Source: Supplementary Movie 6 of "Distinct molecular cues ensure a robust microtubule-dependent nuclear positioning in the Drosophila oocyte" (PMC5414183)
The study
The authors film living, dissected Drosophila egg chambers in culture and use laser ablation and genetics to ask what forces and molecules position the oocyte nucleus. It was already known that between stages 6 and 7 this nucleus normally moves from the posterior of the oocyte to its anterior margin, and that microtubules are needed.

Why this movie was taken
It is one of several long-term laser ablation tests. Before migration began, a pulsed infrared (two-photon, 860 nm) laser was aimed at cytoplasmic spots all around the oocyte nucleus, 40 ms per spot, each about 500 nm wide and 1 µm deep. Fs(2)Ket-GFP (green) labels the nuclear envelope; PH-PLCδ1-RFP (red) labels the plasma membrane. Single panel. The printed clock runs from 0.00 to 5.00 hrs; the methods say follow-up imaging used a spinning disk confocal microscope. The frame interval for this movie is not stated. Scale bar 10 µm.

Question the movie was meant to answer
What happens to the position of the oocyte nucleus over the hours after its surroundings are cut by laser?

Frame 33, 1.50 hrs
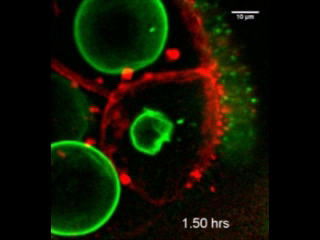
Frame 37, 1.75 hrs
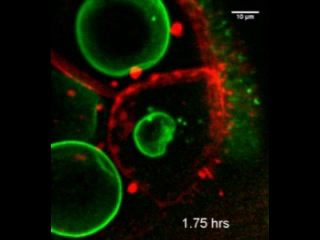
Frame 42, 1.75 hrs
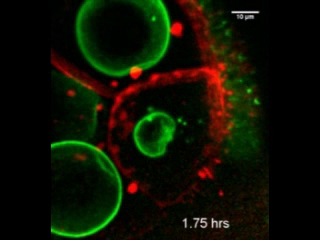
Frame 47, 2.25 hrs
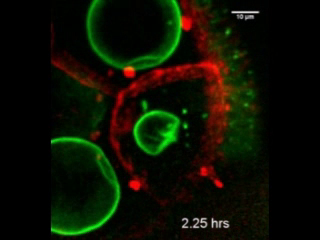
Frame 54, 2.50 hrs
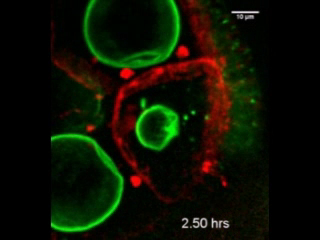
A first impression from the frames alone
Nurse nuclei that were not the ablation target cave in selectively on the side facing the oocyte. Seen: the lower nurse nucleus has a shallow lens-shaped fold by 1.50-1.75 hrs that becomes a deep pocket by 3.50 hrs. The upper nucleus goes from a lens to pleats to a bright folded mass, and the third shows an angular, pointed face. For most of this time the far sides of the two large nuclei stay smooth; their outlines become generally wavy only after about 4.00 hrs. Uniform osmotic shrinkage would not by itself choose one face. Inference: pressure or flow from the oocyte side, cytoskeletal cables near ring canals, or a locally soft envelope could set the direction. Similar folds in other movies of the study mean this need not be an effect of this cut.

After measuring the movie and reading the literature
Nurse-cell nuclei dent on their oocyte-facing side
In four helper-cell nuclei measured in two filmed fly egg chambers, the nucleus slowly caved in on the side facing the egg cell, and because one of those chambers was apparently never cut by laser, the cut is unlikely to be the cause.

First, what is missing. No label in these movies shows ring canals, actin or microtubules, no 3D map exists, complete nurse nuclei far from the oocyte are not in view, and the colcemid movie could not be opened. The cause is therefore untested; what follows concerns direction only.

Nurse cells feed the fly oocyte and have large, round nuclei. Here the laser was aimed around the oocyte nucleus, yet neighbouring nurse nuclei change shape. The first reader said they cave in on the oocyte-facing side.

The pixels agree. In 4 of 4 measured nuclei, in 2 chambers, the dent lies within 60 degrees of the oocyte. In the lower nucleus of this movie (21 distinct images), a faint arc at 1.50-1.75 h becomes a dent 20% of the radius deep at 2.25 h and 49% at 4.00 h. The upper reaches 29%. Most of their far sides are off-frame, so 'far sides smooth' is only partly testable here.

The better test is Movie 10, whose legend names no ablation and where two nuclei are whole. A dent was detected in 19 of 22 nucleus-images (two nuclei, so not independent); in all 19 at least 93% of it faces the oocyte, 42-71 degrees away from the neighbouring nurse nucleus. By eye, 5 of 5 other movies show oocyte-side folds, including Movie 12, also without named ablation. The cut is thus an unlikely cause.

Some measurements weaken the picture. Depth jumps between images, probably with focus. An earlier score gave less polarity in Movie 10. The circle fit leaves out the oocyte-facing arc. Early detections were a red vesicle and an overlapping nucleus. At 5.00 h the lower dent spreads to 156 degrees, and in Movies 8 and 9 folds become widespread.

Uniform shrinkage alone fits poorly: radius is not reduced at onset and rises 8-10% in Movie 10, though the lower nucleus does shrink late (47.2 to 41.4 px).

I favour a local load from the oocyte/ring-canal side (about 45%). Ring-canal actin baskets form at stage 6-7 (PMC12915960) but are short at stage 8. The main rival is stress in culture or from light (about 35%): time in the dish and developmental stage cannot be separated here.

The source paper measures indentation of the oocyte nucleus only; Figures 2 and 3 show folded nurse nuclei without comment. A nurse-cell wrinkling study that I recall could not be retrieved. The wrinkling is probably known; the oocyte-facing direction I did not find in print. Next test: stage 7 chambers fixed at once or imaged in vivo, with ring canals, actin and microtubules labelled, with and without colcemid.

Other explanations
1. Laser cut as cause: about 3%. Same dents in Movies 10 and 12 (no ablation in legend) and in Movie 7, where pulses hit the nucleus itself.
2. Slow culture or light-dose deterioration, with position set by the weakest or most loaded face: about 35%. For: nurse nuclei look round at the start of the movies by eye (Movie 7's first image is too bright to judge well) and fold over hours; waviness becomes general late. Against: onset at 0.75-1.25 h in Movies 10 and 12, whose oocyte nuclei still migrate. Elapsed time and stage are confounded; not tested.
3. Uniform osmotic shrinkage alone: about 5%. Against: no radius loss at onset, one-sided dents. For: lower main nucleus falls from 47.2 to 41.4 px by 5.00 h, so late shrinkage may add to it.
4. Crowding of growing nuclei against the oocyte: about 20%, a form of the main explanation; contact was not measured, and gaps are seen.
5. Optical artefact (focus, overlap, bleed-through): about 3% for the whole; it does explain the false positives listed and probably the jumps in depth.
6. Soft envelope patch facing the oocyte: about 10%; untested.
Causes overlap; numbers do not sum to one.

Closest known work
Nearest opened: PMC5414183 (source): oocyte nucleus indentations, relaxed by colcemid. Same kind of denting, different cell; what is left as new is denting of the nurse nuclei toward the oocyte.
PMC12915960 (opened, passages): ring-canal actin baskets at stage 6-7, asymmetric at nurse-oocyte borders; late-stage nuclear positioning. Same cells and geometry; passages read do not describe stage 6-7 denting.
PMC8896832 (keyword read gave no match for nucleus words; abstract): dynein-driven microtubule flow to the oocyte.
PMC9340552: not in the open collection, unread.
From memory only, a lead: a 2023 Nature Physics study of nurse-cell nuclear wrinkling. Two searches did not return it; I could not check whether it reports an oocyte-facing bias.

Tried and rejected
A free-radius ring fit collapsed onto small circles for the upper nucleus and was discarded. The 90th-percentile deepest-radius score gave weaker polarity in Movie 10, judged due to interior haze, and was replaced by brightest-envelope displacement. Laser effect, shrinkage at onset and neighbour-nucleus direction were checked and found poor accounts. Not done: measurement in Movies 7, 8, 9, 12; a random-direction null; colcemid Movie 2 (five-movie limit). Supplementary Fig. 2A shows no usable nurse nuclei.

